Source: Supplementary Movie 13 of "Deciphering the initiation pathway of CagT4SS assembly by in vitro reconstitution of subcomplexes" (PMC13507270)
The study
The authors purify recombinant proteins of the Helicobacter pylori Cag type IV secretion system (CagX, CagY, CagM; made in E. coli), mix them in vitro, and examine their interactions by electron microscopy, mass spectrometry and high-speed atomic force microscopy (HS-AFM).

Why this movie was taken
It is a sequential-addition experiment. CagX (3.33 µM) is immobilised on APTES-treated mica, then a CagY fragment (PRC-OMCC, 0.3 µM) and afterwards CagM (0.3 µM) are added to the liquid. There are no cells or fluorescent markers: one panel shows surface height, dark low and bright high (colour bar 0 to about 10 nm). Scanning is first intermittent (1 frame on, 5 off), then continuous, at 1 s/frame. The first frame is labelled "CagX on APTES/mica", 0 s, scale bar 100 nm; the last usable frame reads 210 s. The clock may restart and the field or magnification may change between stages; this is unsure.

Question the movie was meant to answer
What, if anything, changes in the shape, height and arrangement of the surface particles as each protein is added?

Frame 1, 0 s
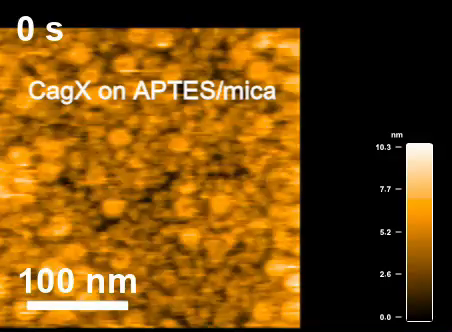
CagX, CagY and CagM are structural proteins of the Cag type IV secretion system, the envelope-spanning machine through which *Helicobacter pylori* delivers the oncoprotein CagA into gastric epithelial cells. In published structures, CagX (VirB9-like) and CagY (VirB10-like) contribute to both the outer membrane core complex and the periplasmic ring below it, while CagM, which lacks a counterpart in simpler systems, helps build the outer membrane part. The experiment asks whether CagX alone can act as a foundation that recruits the CagY fragment and then CagM, and whether binding reorganises it. Membrane, lipoprotein partners and the rest of the machine are absent.

At this starting point CagX already crowds the aminated mica, as a nearly continuous carpet of grains about 10 nm wide with only narrow low gaps. Scattered rounder particles, roughly 20 nm across and about 6–7 nm high on the colour scale, stand above it. These are probably CagX oligomers or small clusters, though the tip broadens widths and height cannot identify stoichiometry. Short streaks along the scan lines suggest some loosely held molecules, or unstable tip contact. No ring or regular lattice is evident, so this disordered layer is the baseline for CagY addition.

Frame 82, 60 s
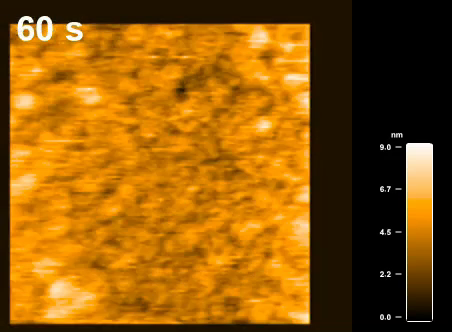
CagX by itself has ring-like order: before CagY arrives, many of the 20 nm particles show a raised rim around a low centre, already clear at 18–24 s. That width is close to the roughly 19 nm periplasmic ring, made of CagX and CagY, in purified complexes (PMC11024343). The simplest reading is that CagX self-associates into small ring-shaped oligomers, though tip shape could exaggerate the hollow and subunits cannot be counted.

The rings begin to lose definition at 36–42 s, before the CagY injection at 48 s, so CagY did not start the blurring. By 54–60 s few can be picked out, and some taller patches, roughly 20–45 nm wide and near the top of the 9 nm scale, sit on a streaky layer. A low spot persists from before the injection, so this is the same field. Unstable tip contact is the likelier cause of the blur. CagY may now be binding over and between CagX molecules, and the patches that appear only after injection could be its first arrivals or loose aggregate. No ordered CagX–CagY assembly is visible yet.

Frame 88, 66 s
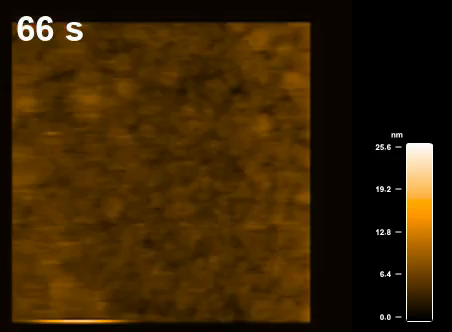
The CagX layer with its added CagY is largely holding steady. It looks much darker only because the height scale now runs to 25.6 nm instead of 9 nm, so this is not protein leaving the mica. Read against the new scale, most of the carpet still sits near 5–7 nm, and several broad raised patches keep their positions, which supports this being the same field.

The stretched scale comes from one streak at the lower edge, only a scan line or so thick. It is probably a loose aggregate dragged by the tip or a brief feedback jump, not a 25 nm-tall assembly.

Streaking has eased a little, and rounded particles about 20 nm across, a few with faint rims, can be made out again. Since the blurring had already begun before CagY was injected, this favours unstable tip contact as its main cause and weakens the idea that CagY dismantled the rings. CagY may be bound on or between them, but the compressed contrast would hide a 1–2 nm addition.

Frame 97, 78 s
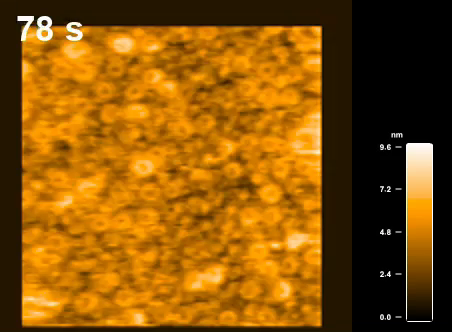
CagX with CagY in the liquid still forms a carpet full of well-defined rings, so CagY does not dismantle CagX rings in general. The same rings cannot be followed, however, because the scan moves to a different area between 66 and 72 s: no earlier particle or low spot has a match after the jump.

Dozens of particles here show a rim around a low centre, at roughly the pre-CagY size and with rims near 5–6.5 nm. A blurred mound at 72 s resolves into a ring in the same place by 78 s, which points to recovering tip contact. Rings are about as numerous as in the first area before CagY, so the view gives no evidence that CagY makes more of them.

A minority of particles reach 8–9 nm, including one distinct ring and a paired cluster, both persisting from 72 s. CagY bound on CagX could add that height, as could a second CagX layer, but with a new area they cannot be called arrivals; they may have been there before CagY. Packing remains disordered, without a lattice.

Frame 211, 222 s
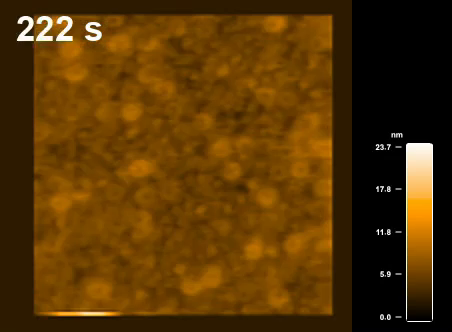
The carpet of CagX, with CagY added, stays in place for more than two minutes while a minority of its sites grow taller. The paired cluster and the tall ring beside it hold the same relative positions from 78 to 222 s, so this is now securely one slowly drifting field, and those tall particles are stable rather than fleeting arrivals.

Several ring-sized sites near carpet height at 78 s, in the lower part of the field and right of centre, stand out by about 126–150 s and remain raised. They gain perhaps 1–3 nm without spreading much. CagY docking onto existing CagX rings would explain this, and its low concentration fits the minority affected; stacking of a second CagX layer is an alternative.

Rings are still crisp at 198 s. At 222 s their hollows fade mainly because an edge streak stretches the height scale to 23.7 nm. No lattice forms, and no change can be attributed to CagM.

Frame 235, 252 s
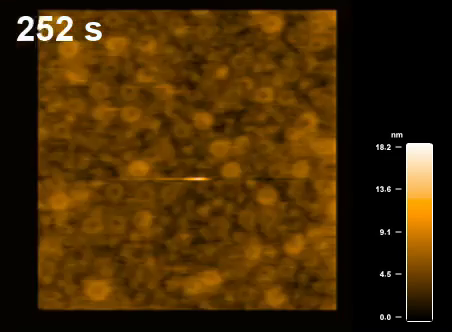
The CagX carpet and its taller sites hold steady, which suggests that whatever has added height is stably bound for these 30 s. The paired cluster, the tall ring near it and the raised particles toward the right all keep their places. They stay roughly 3–4 nm above the carpet, near 7 nm on the scale, once its changes are allowed for.

The sharper scans at 234–240 s add one clue: several of the tallest particles are themselves rings with a low centre. This favours protein docking around an existing CagX rim over a shapeless aggregate landing on it. CagY is the likely candidate, but a second CagX ring stacked on the first would look similar.

By 252 s some tall particles look like filled discs, while several low rings keep their hollows. Material capping the centre is possible, but unstable tip contact, seen as a streak crossing the field, could also do this. I see no clear new wave of binding, no lattice and no identifiable CagM effect.

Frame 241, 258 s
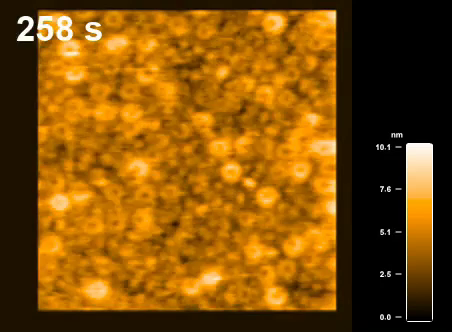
The CagX rings with their added height survive intact, and their open centres are visible again. Several tall particles that looked like filled discs at 252 s, including the one near the middle of the field and its neighbour below and to the right, now show a raised rim around a hollow, in the same places. This argues against my suggestion that material had capped their centres; unstable tip contact was the likelier cause.

The field looks much brighter because the height scale has dropped from 18.2 to 10.1 nm, so this is not a burst of binding. The carpet is still near 3–4 nm, and the tall rims remain roughly 3–4 nm above it. Their persistence supports stable attachment, probably of CagY around CagX rims, though stacked CagX remains possible.

One small, bright particle now sits beside the central ring. It could be a new arrival, but one scan cannot establish binding. No lattice or distinct CagM effect is visible.

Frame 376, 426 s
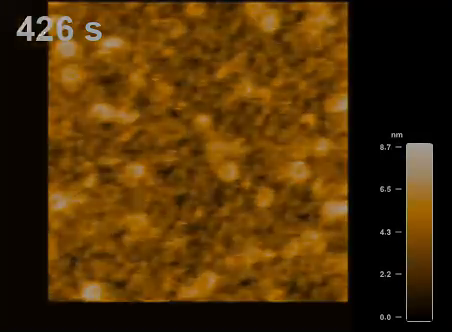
The CagX layer with its added CagY has reached a durable, disordered arrangement. The central ring, the ring to its right and its lower-right neighbour keep their relative positions from 258 to 426 s and still stand above the carpet, so their added height is not loosely held. This fits stable CagY docking on CagX rims, though stacked CagX remains possible. The small bright particle beside the central ring was gone by 282 s, so it did not bind stably.

Many lower rings, crisp at 282 s, are streaked and ill-defined from about 312 s and are mostly blurred at 426 s, with partial recovery at 396 s. CagY filling in between them could contribute, but that recovery points to a fouled or unstable tip more than to disassembly. The tall particle at the right edge drifted into view. The final darkening is a video fade that also dims the height scale, not protein loss. It probably closes the CagY stage, so nothing here can be credited to CagM.

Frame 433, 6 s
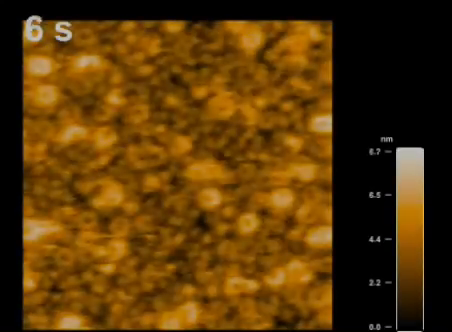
The CagX carpet and its taller sites, probably carrying CagY, come through the restart of the clock intact. The central ring, its right and lower-right neighbours and the tall particles at the right edge keep almost the same arrangement, shifted together by about 30 nm, so this is the same field scanned again after a gap of unknown length. The carpet and the tallest particles stay near their earlier heights.

Many low rings that were smeared at 426 s are crisp again at 4–6 s, with open centres. Their return in the same field strengthens the tip-contact explanation for the blurring and argues against disassembly or extensive filling-in by CagY.

One ring-like particle just above the central ring stands tall at 4 s but is only part of a low, broad mound at 6 s. It may be flexible or loosely held protein, or an unstable scan. This looks like the baseline of the continuous-scanning stage; no CagM binding can be identified.

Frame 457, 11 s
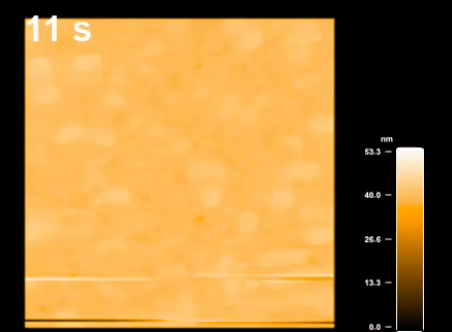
The CagX carpet and its taller sites, probably carrying CagY, do not change their arrangement. The central ring, its right and lower-right neighbours and the tall particles at both side edges keep their places to 10 s, close to 8 nm high. The lower-right ring looks filled at 9 s but is hollow again at 10 s, too brief for convincing capping by protein. The particle just above the central ring stands out again at 8–9 s, so its flattening at 6 s was not detachment; it may be a flexible, loosely anchored assembly or simply poorly tracked.

At 11 s the layer has not grown to 40 nm: a downward spike near the lower edge resets the height zero and stretches the scale to 53.3 nm, while the same tall sites remain faintly visible. This abrupt jolt could be the disturbance from injecting CagM, but no label confirms it, and CagM binding cannot be judged at this contrast.

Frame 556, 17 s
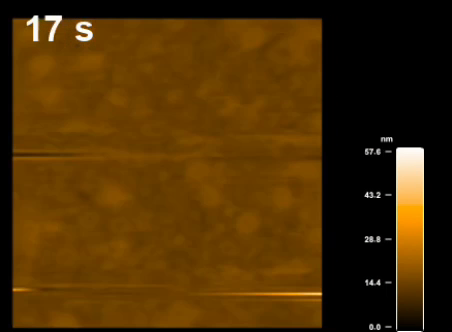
CagM has now been added to the liquid over the CagX layer and its presumed CagY, and the existing assembly withstands the addition without an obvious early change. The label confirms that the jolt at 11 s coincided with CagM injection, as I had suspected. By 13 s the central ring, its right and lower-right neighbours and the left-hand tall particles are back in place. They still reach only about 7–8 nm, and several, including the lower-right one, keep a hollow. CagM has therefore neither dislodged these sites nor capped them with a large added mass.

That is not evidence against binding. At 0.3 µM, even fairly fast association would probably take several seconds or more, with mixing adding delay, and a thin layer around a rim could go unnoticed.

At 17 s the tall sites remain faintly visible, but spikes stretch the scale to 57.6 nm and raise the apparent baseline, so this is not layer growth. Rings cannot be judged here, and no CagM-driven reorganisation is yet detectable.

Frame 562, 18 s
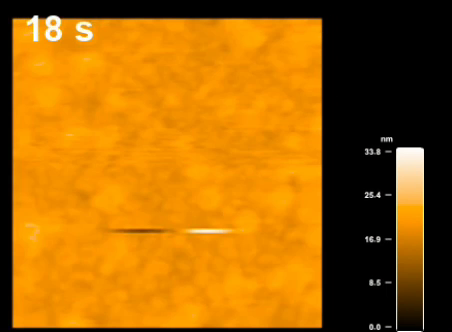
The CagX carpet and its taller sites, probably carrying CagY, hold their arrangement about 7 s after CagM was added. The central ring, its right and lower-right neighbours and the tall particles toward the left still stand out in the same places, so the spikes at 17 s left no visible damage.

The apparent brightening is not CagM coating the surface. A single dark-then-bright scan line, probably a feedback jump or a brief bump against loose material, lowers the height zero, so the whole carpet reads near 20 nm on a 33.8 nm scale. The pale arcs on a few left-hand particles are probably their highest rim edges crossing a step in the height palette; they suggest some rims persist, not that new rings have formed.

CagM may already be binding, but an added 1–2 nm would be hard to see at this contrast. No reorganisation or lattice is detectable.

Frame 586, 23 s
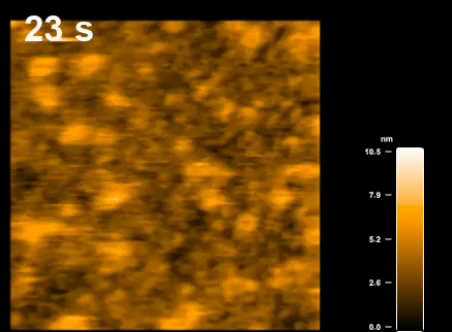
The CagX carpet and its taller sites, probably carrying CagY, are still intact 8–12 s after CagM was added. At 19–20 s the central ring, its right and lower-right neighbours and several left-hand particles are crisp and sit where they did before injection. They still reach only about 7–8 nm, so CagM has added no obvious height.

From 21 s many outlines soften and streak, especially on the left. By 23 s the central ring and several left-hand sites look filled and the particle above the central ring has spread into a mound, while the lower-right ring keeps its hollow. CagM, binding loosely over rims and centres, could do this. However, similar blurring has come and gone earlier with no protein newly added, both before the CagY injection and late in the CagY stage, so fouled or unstable tip contact is at least as likely. The darker carpet at 23 s mostly reflects the scale rising from 8.1 to 10.5 nm, not protein loss. Only filling that persists once sharp scans return would point to CagM.

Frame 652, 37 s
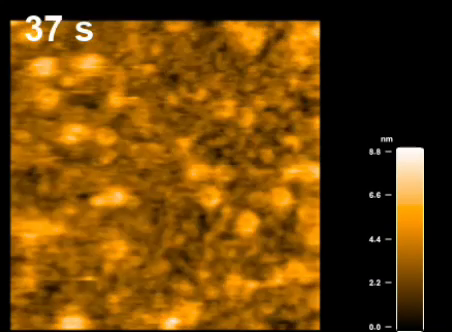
The CagX carpet and its taller sites, probably carrying CagY, remain in place 26 s after CagM was added, and the test I set at 23 s gives only a partial answer. The site right of the central ring shows a clear hollow at 32 s but looks mostly filled again by 37 s. The central and lower-right rings, solid at 34 s, regain a faint hollow at 37 s, when two left-hand particles also show rims. Filling that reverses within seconds is better explained by unstable tip contact than by CagM stably capping the rings.

Several left-hand sites stay streaked or filled. One alternates between a compact and an elongated form, perhaps because a flexible or loosely held portion moves under the tip. CagM could contribute, but these sites were already streaky. The tallest sites remain near 8 nm, so no sizeable CagM layer has formed; sparse or thin binding around rims would still be missed. No lattice appears.

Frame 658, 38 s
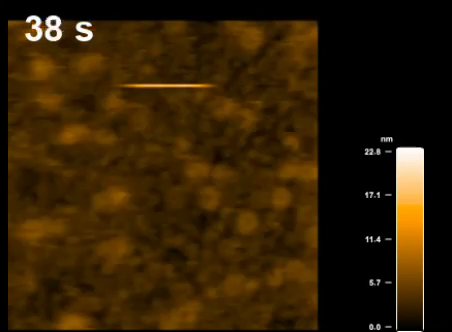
The CagX carpet and its taller sites, probably carrying CagY, do not visibly change 27 s after CagM was added. The central ring, its right and lower-right neighbours and the main left-hand particles keep their places, and the tallest still read roughly 7–8 nm, so neither loss of protein nor a sizeable CagM layer is evident. The surface looks darker because the scale rises from 8.8 to 22.8 nm.

One streak sets that new maximum. It spans several particle widths but is only about a scan line thick, so it is probably a feedback jump or loose material, possibly free protein, caught briefly by the tip. A bound CagM complex should appear over several neighbouring lines.

The central ring may retain a faint rim, but this contrast cannot test whether the others are hollow. The shape-changing left-hand site looks broader again, continuing its earlier flicker rather than showing new binding.

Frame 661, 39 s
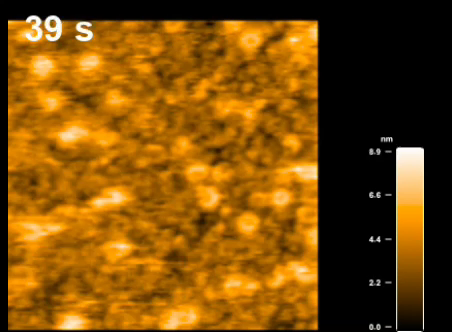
The taller CagX rings, probably carrying CagY, are still open 28 s after CagM was added, so CagM has not stably capped them. With the height scale back from 22.8 to 8.9 nm, the central ring, its right and lower-right neighbours and one near the top right all show a rim around a hollow. Their rims remain around 7–8 nm, with no sizeable added layer. The streak at 38 s has left nothing behind, so it was not a stably bound complex.

The left-hand particles remain filled or drawn out along the scan direction, even though rings crossed by the same scan lines are crisp. A uniformly blunt tip therefore cannot be the whole explanation. These sites may hold looser, more mobile protein, possibly with CagM, or the tip may track poorly on that side. Because their streaking began before CagM, I favour no specific CagM effect yet.

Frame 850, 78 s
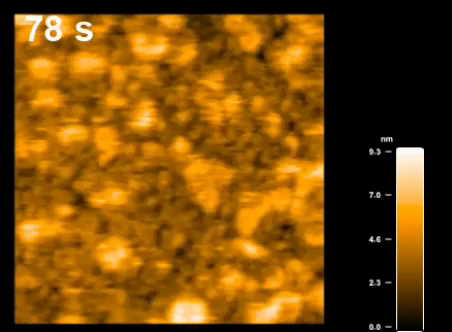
From 52 s after CagM injection, the surface assemblies begin to reorganise, the first change that plausibly reflects CagM and a revision of my "no specific effect" reading. The tall rings stay separate to 62 s. Between 62 and 66 s the gap between the right and lower-right rings fills by about 2 nm, and the two stay joined as an arc beside a slightly lowered patch of carpet. Their rims keep almost the same height, so this is bridging rather than stacking.

A second event is abrupt: from one scan to the next, at 73–74 s, an open-sided ring about 30 nm across appears near the top of the field, over 2 nm above what had been plain carpet, and it stays. A preformed CagM oligomer may have landed, or CagM may have built quickly on a CagX–CagY ring hidden in the carpet. The bottom and lower-left particles also broaden and rise by 1–2 nm. The central ring and its upper neighbours blur together at 78 s but were resolved at 75 s, so that may be one poor scan.

In the study's companion film on bare mica, CagM likewise widens CagX–CagY rings within a minute. That favours CagM here, though composition is not visible and tip-driven displacement remains possible.

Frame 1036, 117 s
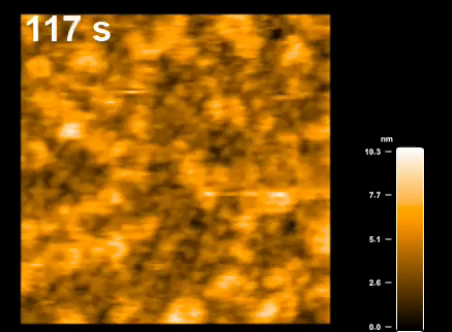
The surface assemblies keep reorganising 67–106 s after CagM injection, and much of the change is now ring formation. In the lower left, a ring about 30–35 nm across appears on carpet that lacked it at 84 s: faint at 88 s, distinct by 91 s, and back in the same place at 104 and 117 s after blurred scans. Its rim is about 23 nm across from crest to crest, roughly twice that of the original CagX rings. The adjoining mound shows a hollow around 91–94 s, another ring above it is visible from about 94 to 111 s, and the open ring near the top persists. Nearby mounds join into irregular strands, while the ground between them becomes lower, so the surface is rougher, not simply taller.

CagM may be assembling around CagX–CagY rings already in the carpet to make wider ones, and linking neighbours. In the study's companion film, CagM on CagX without CagY also produces strands and broad clusters, so this reshaping may not need CagY. Delayed CagY binding or tip-driven rearrangement is less likely after minutes of a steady surface, but the new rings' composition is unknown.

The large bottom particle persists throughout, so reorganisation is uneven. No ordered array forms.

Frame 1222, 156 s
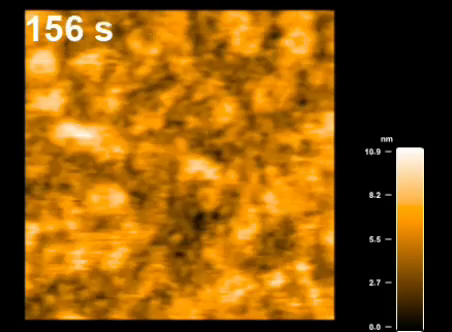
The assemblies formed after CagM addition now gain height locally as well as spreading. On the left, an elongated oblique cluster takes shape by 123–130 s, holds its place, and stands about 4.5–5 nm above the carpet by 149–156 s, up from about 3 nm at 117 s. The upper-left particle rises similarly at 142 s. They read 9–11 nm, but part of that comes from the scale's zero, which drops as the gaps deepen; the real excess over the tallest pre-CagM sites is nearer 1 nm. To the right of the central particle, another site rises about 2 nm at 139 s and falls back by 154 s. CagM joining CagX–CagY assemblies is a reasonable explanation, but delayed CagY binding or mobile loose aggregate is possible.

Rings of similar width coexist with these clusters: near the top right one has a clear hollow at 156 s, and a broader, lower one, about 30 nm across, lies below it and toward the centre. The lower-left ring is streaked at 156 s, but combining neighbouring scans still shows its rim and hollow, so it has not come apart. The large bottom particle sinks after 130 s, partly because drift carries it to the edge of the scan. Assembly thus remains uneven and partly reversible, or tip-disturbed, without an ordered array.

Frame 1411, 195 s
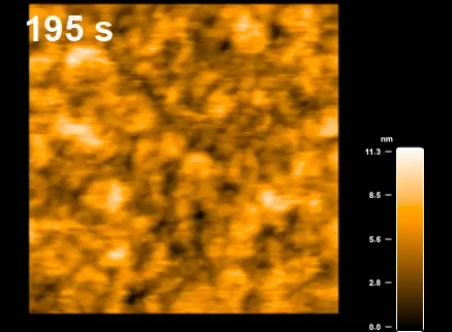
The CagX–CagY surface, about 145–185 s after CagM addition, keeps exchanging height between sites instead of growing as a whole. To the right of and below the central particle, the site that had subsided by 154 s rises again, from near 7–8 nm to about 10–11 nm between 162 and 169 s. It stays tall through 182 s, then subsides slightly. The oblique left-hand cluster holds its place throughout. CagM may be docking at scattered sites and dissociating from some of them, but delayed CagY binding or loose protein moved by the tip could look the same.

Rings are now the most persistent products. The lower-left one has its hollow at 162, 169, 176 and 188 s, in the place where it formed more than a minute before. In the upper left, the edge particle drops back while its right-hand neighbour opens from about 178 s into a broad, lopsided ring roughly 40 nm across, tallest on its upper side. That approaches the 42 nm outer-membrane cap (PMC11024343), although Cag3 and CagT, parts of the native cap, are absent here. The mound above the lower-left ring shifts between disc and bright-sided crescent, suggesting uneven or mobile protein on its rim. The two upper-right rings are no longer clear at 195 s. No lattice or uniform core complex forms.

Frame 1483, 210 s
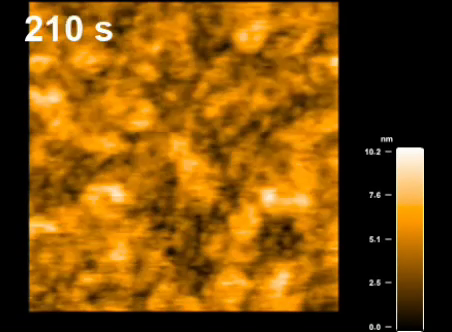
The CagX–CagY surface keeps rearranging to the end, about 199 s after CagM addition, while its wider rings outlast the clusters. The lower-left ring still shows its rim and hollow at 200 s and more faintly afterwards, about two minutes after it formed. By contrast, the rounded central particle breaks up by 200 s, and an oblique strand occupies its place by 208–210 s. The oblique left-hand cluster, stable until 195 s, loses about 0.5–1 nm, so its added height was not permanent.

In the lower right, the low patch of carpet at about 2–3 nm is not a new loss: it has been low since the neighbouring rings joined and has deepened gradually. Streaks partly hide it at 197–199 s before it stands out again at 201–210 s. A mound below it rises by 198 s and persists, while the elongated site above it remains tall. Protein from the patch may have fed its neighbours over these minutes, but detachment or sweeping by the tip is equally possible.

CagM plausibly promotes this turnover, but the movie cannot identify it in any particle. The raised sites framing the low patch are irregular, and no complete core complex can be recognised.

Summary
CagX, CagY and CagM are structural proteins of the *H. pylori* machine that injects CagA into gastric cells; here they meet on mica without membrane or other partners. On the first clock, CagX forms a crowded carpet containing ring-like oligomers about 20 nm across, clear by 18–24 s, before CagY. The rings blur from 36–42 s, before the CagY injection at 48 s, so CagY did not start this. The scan then moves to a new area between 66 and 72 s, where rings are crisp and about as numerous by 78 s. Within that area a minority of sites gain roughly 1–3 nm by 126–150 s and remain raised, some as open rings, probably through CagY docking.

On the second clock, CagM enters at about 11 s. Tall rings remain open and separate to 62 s. At 62–66 s two neighbours become bridged, and at 73–74 s an open ring about 30 nm across appears on plain carpet. A lower-left ring of 30–35 nm forms at 88–91 s and lasts essentially to the end; others follow, one roughly 40 nm across by 178–192 s. Irregular strands and clusters form among them, some standing 4.5–5 nm above the carpet at 139–195 s before several subside. The ground between them deepens, including a patch in the lower right that sinks gradually from about 70 s. No lattice or complete core complex forms.

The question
The movie answers this partly. CagX alone gives a disordered, ring-bearing carpet (18–30 s). CagY does not dissolve such a carpet and is followed by modest, lasting height gains at scattered sites (78–258 s), but the change of area at 66–72 s means no ring is seen both before and after CagY. CagM is followed, after about 50 s, by the larger change: surface roughness, near 1.1 nm for minutes beforehand, rises to 1.4–1.6 nm by about 95 s, and wider rings, absent until 73 s, become common. That timing, and the study's film of CagM widening CagX–CagY rings on bare mica, make CagM the likely cause. Composition is still not visible, no buffer-only injection is shown, and tip contact and delayed CagY binding are not excluded. Each scan has its own height zero, so absolute height cannot be compared, and frames with stretched scales, such as 252 s and 17 s, cannot be compared by brightness.

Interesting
1. CagX makes rings without its partners, close in width to the 19 nm CagX–CagY periplasmic ring of purified complexes (PMC11024343). Self-assembly could template later recruitment. I am fairly sure of the rings, but not of their subunit number or whether the mica promotes them. Mass photometry or native mass spectrometry in solution, and HS-AFM on another surface, would test this.

2. The rings formed after CagM are about twice as wide, crest to crest, as the original ones, and one persists for about two minutes. CagM may build an outer ring around a CagX–CagY core, a partial version of the outer-membrane cap. I am confident of the width and timing, less of the cause. In the companion film of CagM added to CagX without CagY, strands and broad clusters also form, so CagY may not be required for the reshaping. A CagM concentration series, a buffer injection and gold-labelled CagM would separate these.

3. Irregular clusters gain and lose height while rings last, and carpet sinks beside the first pair of rings to join. Perhaps closed rings hold CagM more firmly than open strands do, and draw CagX from nearby; or the tip sweeps loose protein away. I am sure of the difference in lifetime at the sites followed, but unsure of its mechanism. Varying tip force, leaving areas unscanned, washing out CagM and crosslinking would test it.

